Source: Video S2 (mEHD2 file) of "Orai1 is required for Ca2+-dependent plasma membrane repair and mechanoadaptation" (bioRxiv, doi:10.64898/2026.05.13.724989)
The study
The authors work with human MDA-MB-231 triple-negative breast cancer cells. They ask what EHD2, a protein associated with caveolae (small plasma membrane pits), and the plasma membrane calcium channel Orai1 do in membrane repair and in responses to mechanical force.

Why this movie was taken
It is one of a set comparing wild-type, EHD2-knockout, ORAI1-knockout, CAV1-knockout and mouse-EHD2-reconstituted cells. From its file name, this one shows EHD2-knockout cells stably expressing mouse EHD2. Cells carry transfected R-GECO1.2 (red, a calcium reporter that is brighter when cytoplasmic calcium rises). A pyramidal-tipped atomic force microscope cantilever presses locally on the cell (maximum 100 nN, held 20 s) during live confocal imaging at 37 °C. Single panel, 11 frames, printed clock from -63 to 150 s, about 21 s apart on average; time zero is presumably the indentation, but this is not stated. The indented spot is not marked in the two frames seen. Scale bar 10 µm.

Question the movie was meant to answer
Does the cytoplasmic calcium signal in this cell change around the time of local indentation, and if so, when and where?

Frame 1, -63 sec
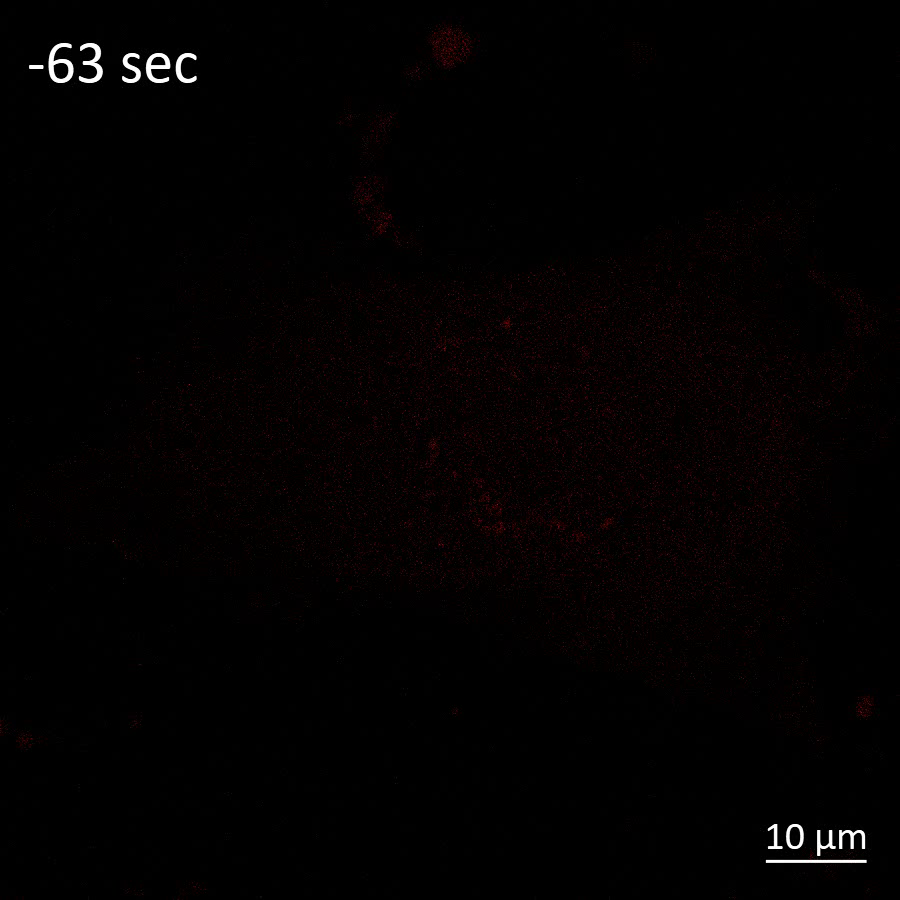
This MDA-MB-231 cell is at rest, holding its cytoplasmic calcium low: R-GECO1.2 is barely above background across a spread cell roughly 85 µm long, with no hot spot at its margin. The resting signal is about half as strong in the narrow, tapering half as in the broad half, probably because less reporter-filled cytoplasm lies in the optical section there. Dim signal alone cannot separate low calcium from low reporter expression, so this frame serves as the cell's own baseline, region by region.

Cells generally keep cytosolic calcium near 100 nM against millimolar levels outside, using pumps in the plasma membrane and ER. A tear, or the opening of channels, therefore lets calcium rush in, and in many cells that influx triggers membrane repair. EHD2 is an ATPase that assembles at caveolar necks and stabilises caveolae, which can flatten to buffer tension; in triple-negative lines it also helps keep Orai1 at the cell surface (PMC9988264). Orai1 classically opens when STIM1 senses ER store depletion. Here the knockout cell has been given mouse EHD2, so the test is whether pressing on it evokes a calcium response.

A few brighter puncta, some in an arc within the cell body, are probably reporter accumulated in lysosomes, or autofluorescence, rather than calcium release; a related mApple-based sensor forms calcium-insensitive deposits in lysosomes of neurons (PMC4846379). If so, they should stay largely unchanged when cytosolic calcium rises.

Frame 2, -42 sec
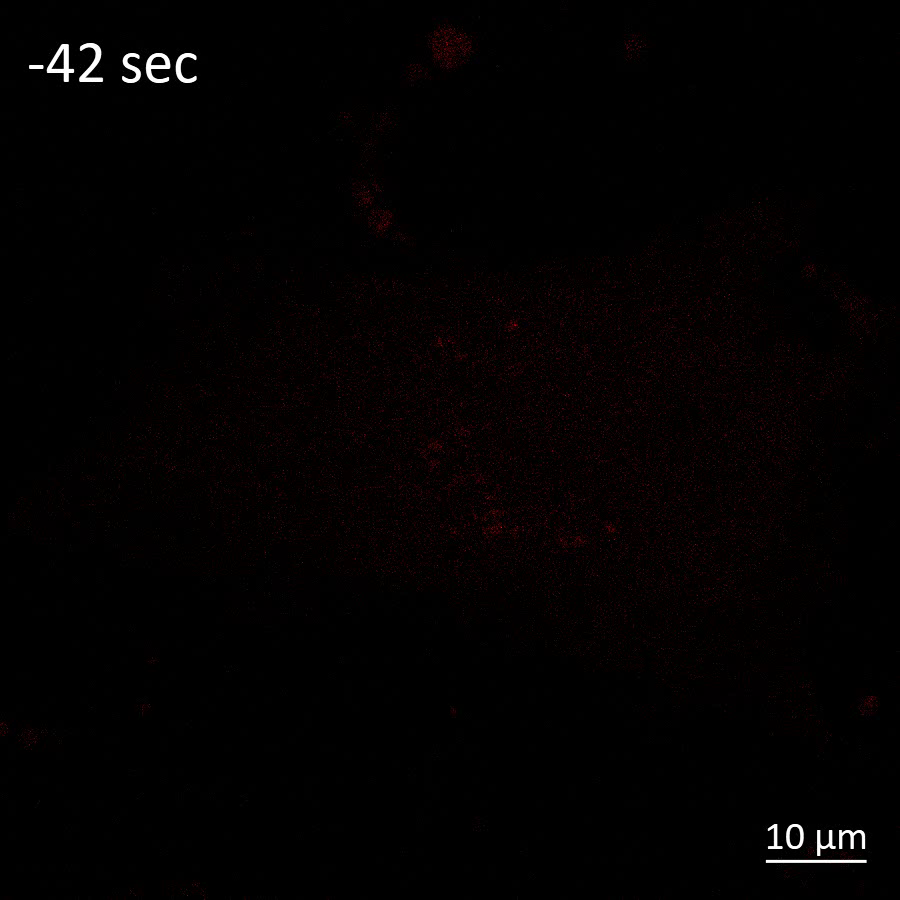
The cell is still holding its cytoplasmic calcium at the resting level. R-GECO1.2 stays as faint as it was 21 s earlier, with the same weaker signal in the narrow half and no focal rise or spreading front. Two matching frames make the baseline more secure: pumps and leak appear to be in balance, with no sign of sustained spontaneous calcium activity, although a spike lasting only a few seconds could fall between frames.

The puncta in the cell body persist, but several have shifted by about a micrometre or less and the arc has rearranged slightly. That suits small organelles being jostled or carried along microtubules, and supports the lysosome reading over calcium release, which would more likely flare and fade in place. Their identity remains a guess without a lysosomal marker. If time zero is the indentation, this is still the unloaded cell, so it says nothing yet about mouse EHD2's effect.

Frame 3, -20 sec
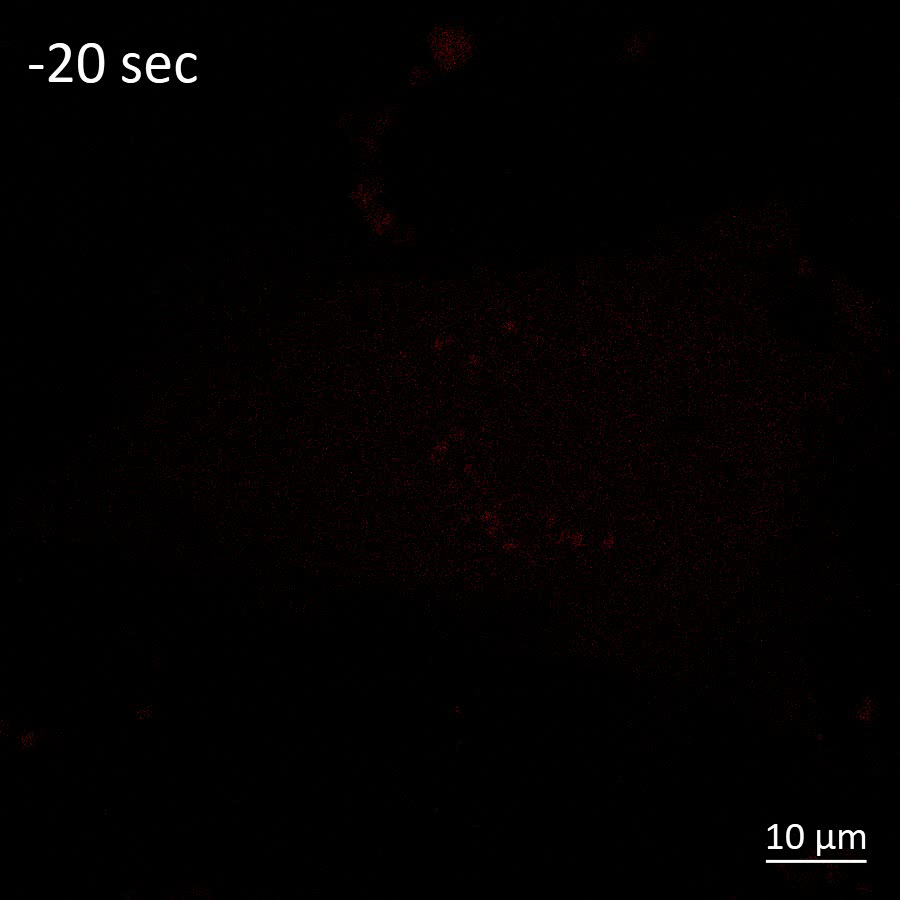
The cell is still at calcium rest. R-GECO1.2 remains faint, weaker in the narrow half and thin margins than in the broad half as before, with no difference from the previous frame beyond noise, so cytosolic calcium shows no detectable drift over roughly 43 s. If time zero is the indentation, this is probably the last unloaded frame, and a clear rise in the next ones would be hard to put down to a slow upward trend already under way.

The puncta persist and again make only small moves, with one at the end of the arc shifting by about 1.4 µm. That net pace, under 0.1 µm/s, is far slower than a sustained motor-driven run, so these organelles are probably confined or making short back-and-forth moves, though sampling every 21 s hides the actual path. They neither flare nor seed a spreading signal, which still fits lysosomal reporter or autofluorescence better than local calcium release.

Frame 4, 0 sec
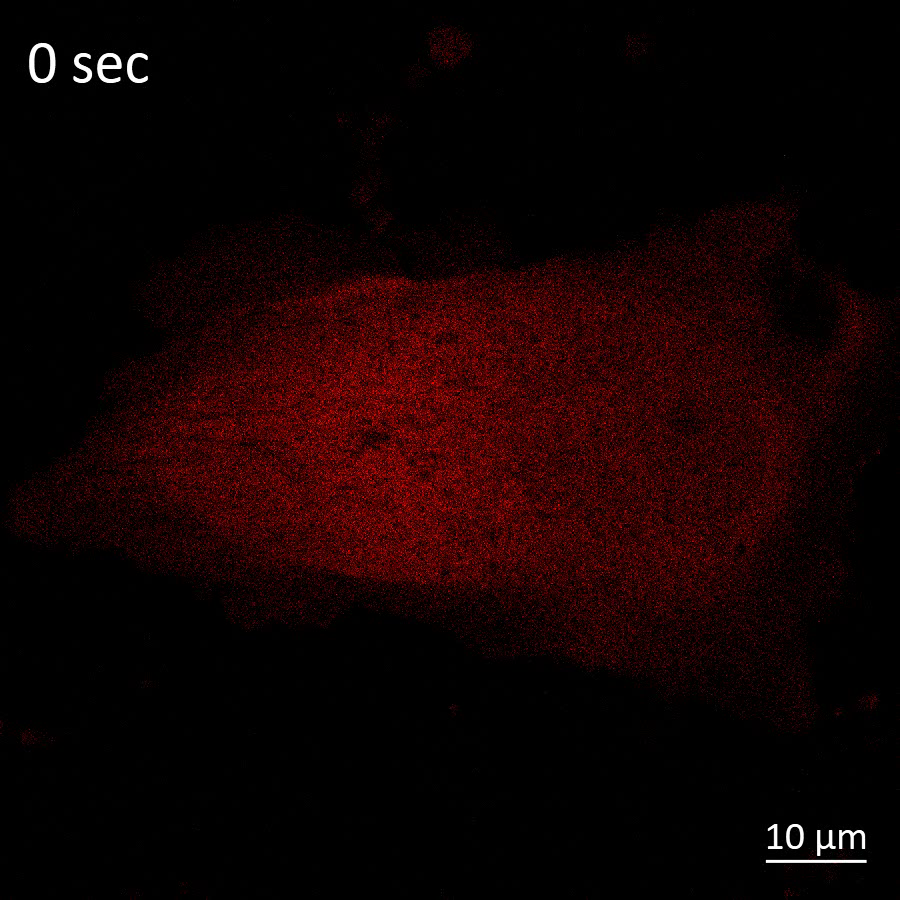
The cell has raised its cytoplasmic calcium throughout, with R-GECO1.2 climbing about ninefold from rest within about 20 s. Debris outside the cell has not brightened, which argues against a change in detection settings. Thin lamellae along the flanks now show as well.

A dark hollow about 3 µm long has appeared in the brightest part of the narrower half, where nothing dark was detectable before. It is most likely the dent where the tip displaces cytoplasm, since the companion movies show a similar hollow appearing at their time zero; that makes this frame contact or shortly after it. Around the dent and toward the tapered end the signal has risen about thirteenfold, against six- to sevenfold in the broad half. The narrower half was the dimmer one at rest, so thickness alone cannot explain the reversal: calcium probably entered or was released first on the dented side and is still spreading. The broad half probably also holds the nucleus, which may fill later, as it does in some companion cells. Diffusion alone is slow over tens of micrometres, so ER release or channels elsewhere probably amplified the signal. A tear, stretch-gated channels and Orai1 all remain possible.

The puncta did not brighten with the cytosol and no longer stand out, consistent with lysosomes or autofluorescence. A second dark patch, in the broad half, was already there at rest and is probably an organelle or nucleolus excluding the reporter.

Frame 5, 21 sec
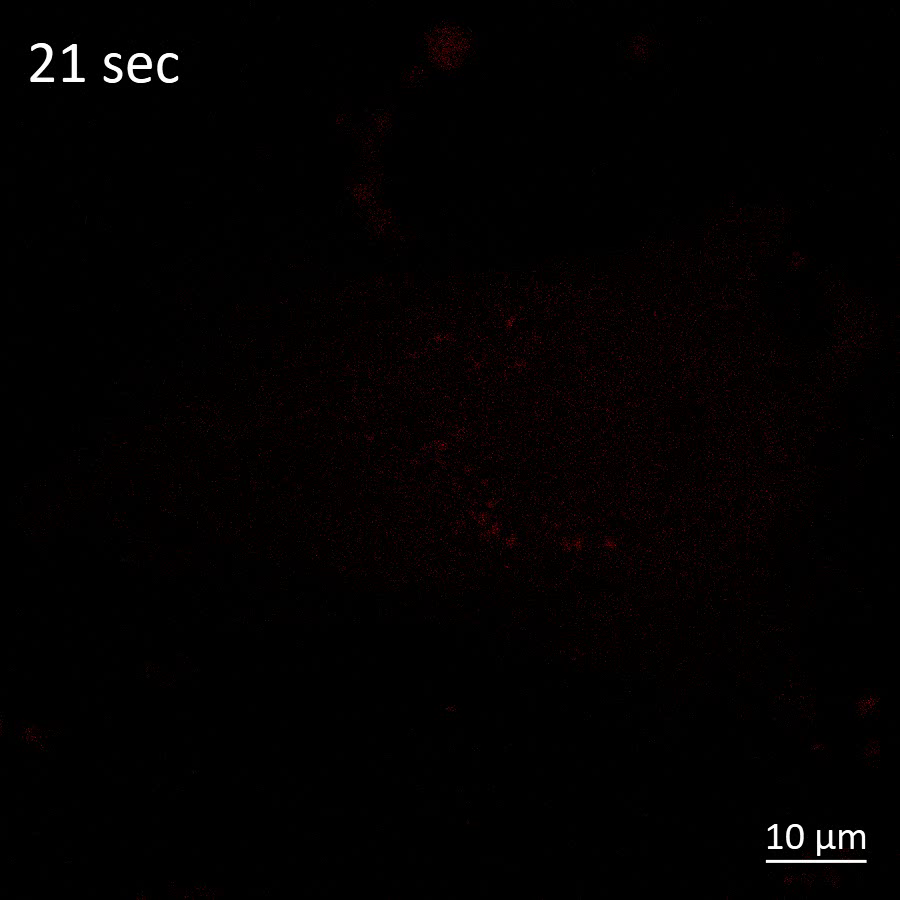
The cell has cleared its calcium load: R-GECO1.2 has fallen from bright throughout to its faint resting level or slightly below within one 21 s interval. Debris outside the cell keeps its brightness, so this is unlikely to be a detection change. Plasma membrane and ER pumps, perhaps helped by mitochondria, have probably overtaken entry, which must have stopped or become small. That suits brief channel opening, or a small tear that resealed, and gives no sign of a sustained Orai1-type plateau.

The dark hollow is gone, so the tip has probably lifted and the cytoplasm refilled its dent; whether calcium fell under load or on release cannot be told from one frame. The narrower half, which was pressed, sits about a fifth below its own baseline, while the broad half is within a few per cent of its own. Pumps may have overshot there, or reporter may have leaked through a tear or been squeezed out of the section; the dip cannot say which. A faint new spot lies where the dent was, perhaps a membrane scar, trapped reporter or an organelle.

The other puncta are visible again in much the same arc, supporting masking by cytosolic signal rather than a calcium response of their own.

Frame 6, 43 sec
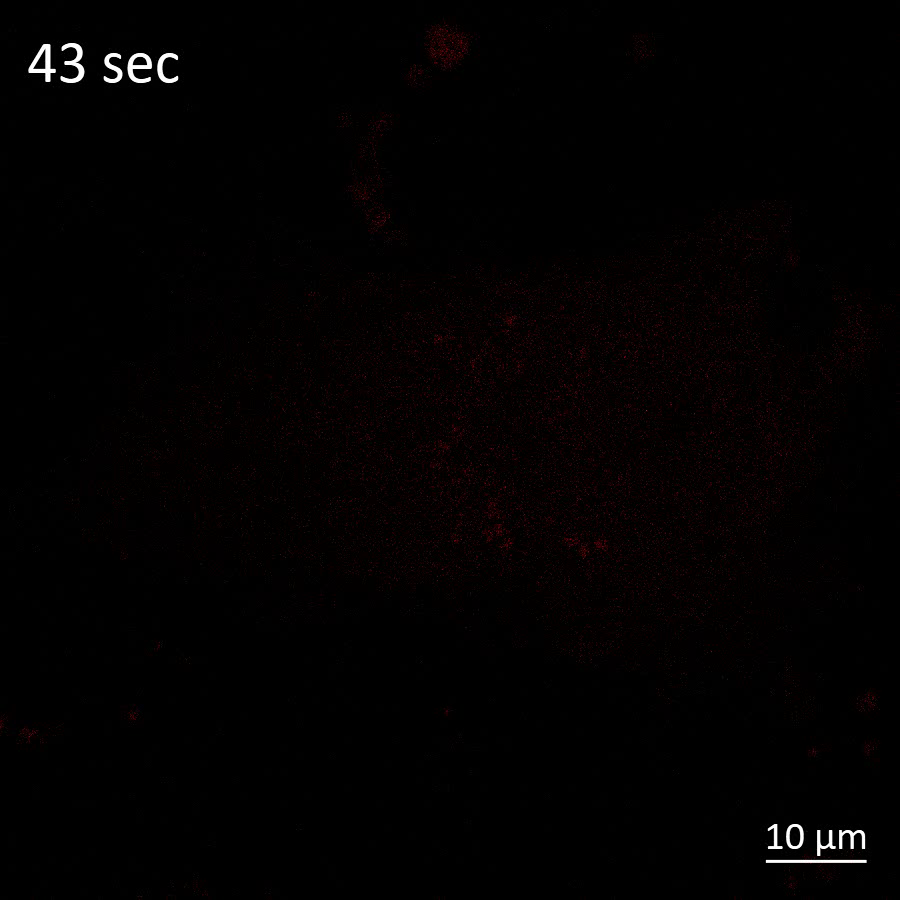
The cell is holding its cytoplasmic calcium at or just below rest. R-GECO1.2 is unchanged since 21 s, with no second rise or oscillation, and the pressed, narrower half is still about a fifth below its own baseline. The one transient has therefore ended, rather than being the first of a closely spaced series, although a brief spike between frames could be missed. If the dent marked contact at 0 s, the 20 s hold should be over, and unloading has left no calcium rise visible here.

An open tear would probably keep cytosolic calcium high, so any breach has likely resealed or become too small to overwhelm the pumps. The cell also keeps its spread outline and most of its reporter signal. The lack of a plateau does not rule out Orai1: weak entry could be taken straight into the ER by SERCA without raising bulk calcium.

The faint spot stays in place at the former dent, though dimmer. With no calcium signal spreading from it, it looks more like a fixed deposit than continuing entry. The puncta at the arc's end have drawn together by about a micrometre, on the same scale as their motion before the transient.

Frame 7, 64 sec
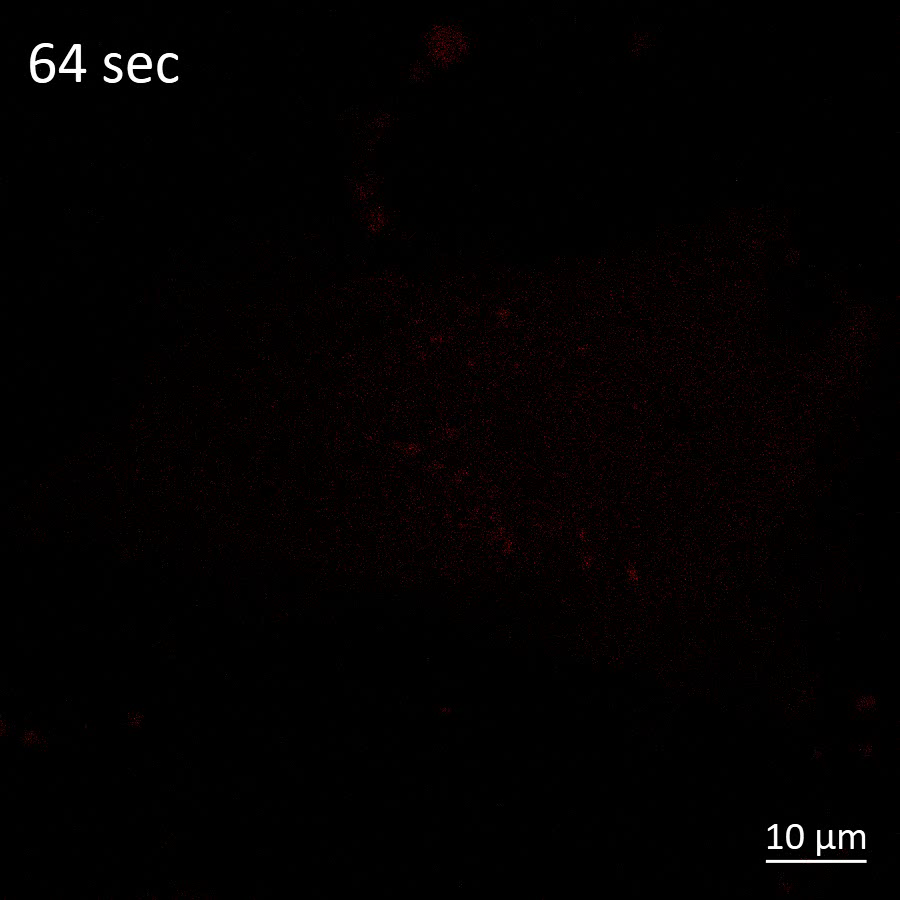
The cell keeps its cytoplasmic calcium at rest for a second interval after clearing the transient: R-GECO1.2 stays faint, with no delayed rise, and the pressed half has regained part of its shortfall, now about an eighth below its own baseline. If contact was at 0 s, the expected 20 s hold ended about 40 s ago, so any resealed breach has not visibly reopened. The slow regain could be calcium settling after an overshoot of the pumps, reporter diffusing back, or the dented region regaining height.

The organelles are now more mobile. At one end of the arc the three clustered puncta have spread apart, with the outermost apparently about 4 µm further out, away from the former dent. At the other end a bright punctum has moved about 3 µm toward it, cutting its distance from about 7 to 4 µm. If these are the same puncta, net speeds of 0.15–0.2 µm/s suggest intermittent motor transport, probably along microtubules, so confined motion no longer fits them all. In other cells lysosomes fuse with the plasma membrane during repair (PMC4814109), but one organelle approaching while others leave is weak evidence for recruitment.

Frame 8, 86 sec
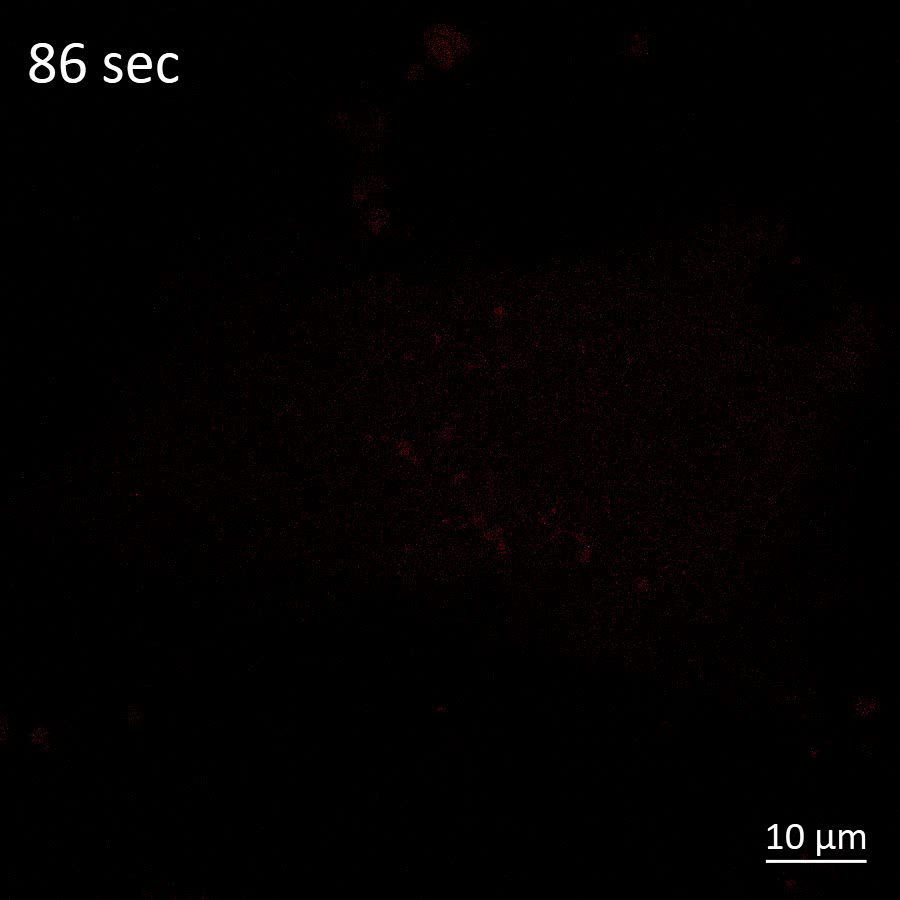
The cell still holds cytoplasmic calcium at rest, with R-GECO1.2 as faint as at 64 s and the pressed half still about an eighth under its own baseline. If contact was at 0 s, this is about a minute after the expected unloading, so a single transient remains its only visible calcium response. A signal that is no longer falling also argues against continuing loss of reporter through an open breach, though slow leakage would be hard to detect at this brightness.

The organelles have slowed again. The outermost punctum moved only about 1.5 µm further out, under 0.1 µm/s, compared with its apparent 4 µm run before, which fits stop-and-go transport. Beside it, the two neighbouring puncta have given way to one with a faint curved extension, and dim spots have appeared a few micrometres inward; movement, contact, tubulation or focus could each explain this. The punctum heading the other way has crept further toward the former dent and now lies about 3.4 µm from it, while the faint spot at the dent itself has not moved. None seeds a spreading calcium rise, and lysosome fusion at a wound cannot be seen here.

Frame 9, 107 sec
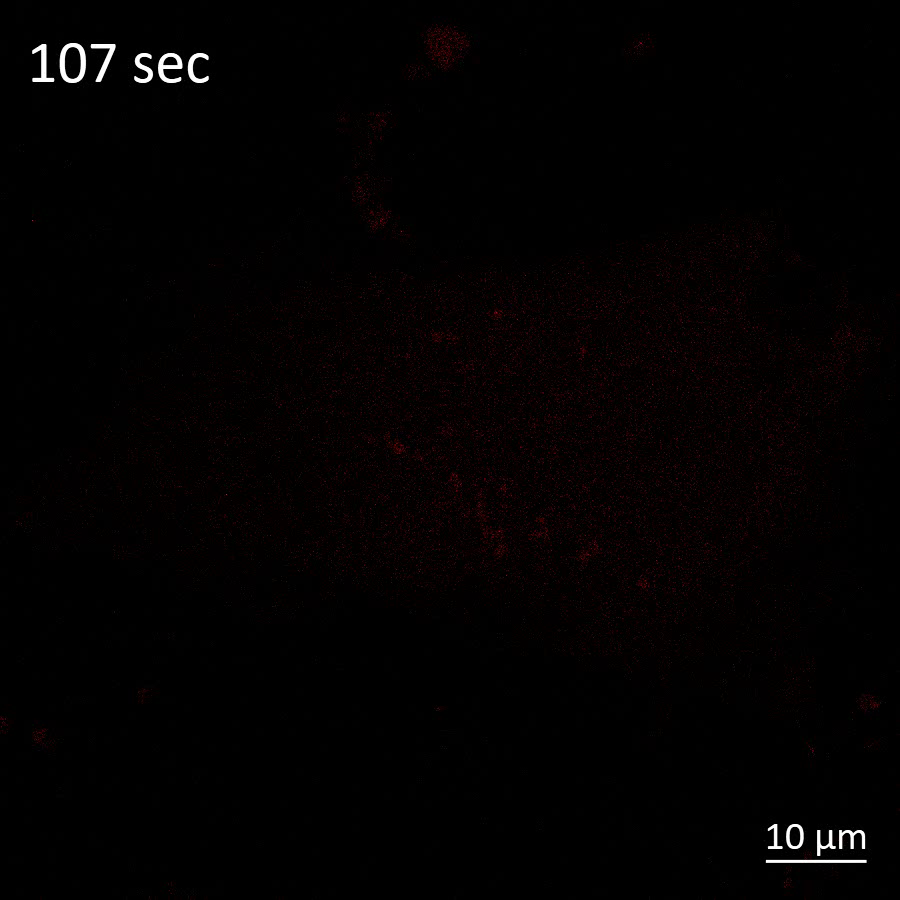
The cell is still holding cytoplasmic calcium at rest: R-GECO1.2 is close to its level at 86 s, with no late rise, and the pressed half continues to creep back toward its own baseline. If contact was at 0 s, the cell has now stayed quiet for about 85 s after clearing its single transient. Pumping evidently still matches any remaining leak, so a delayed second wave looks less likely, though this cannot tell a resealed tear from channels that opened briefly and closed.

The outermost punctum has stopped, with no measurable displacement after its apparent run and slower drift, which strengthens the stop-and-go reading. Its neighbour has lost the faint curved extension and is now a short, compact body, so that extension was either short-lived or partly noise. At the opposite end the leading punctum has moved another 0.6 µm or so toward the former dent, now about 2.7 µm away, so its approach is sustained over three intervals. The rest of the arc has regrouped into a loose line without following it. One organelle could be carried there by chance along a track, so recruitment to a wound is possible but not shown.

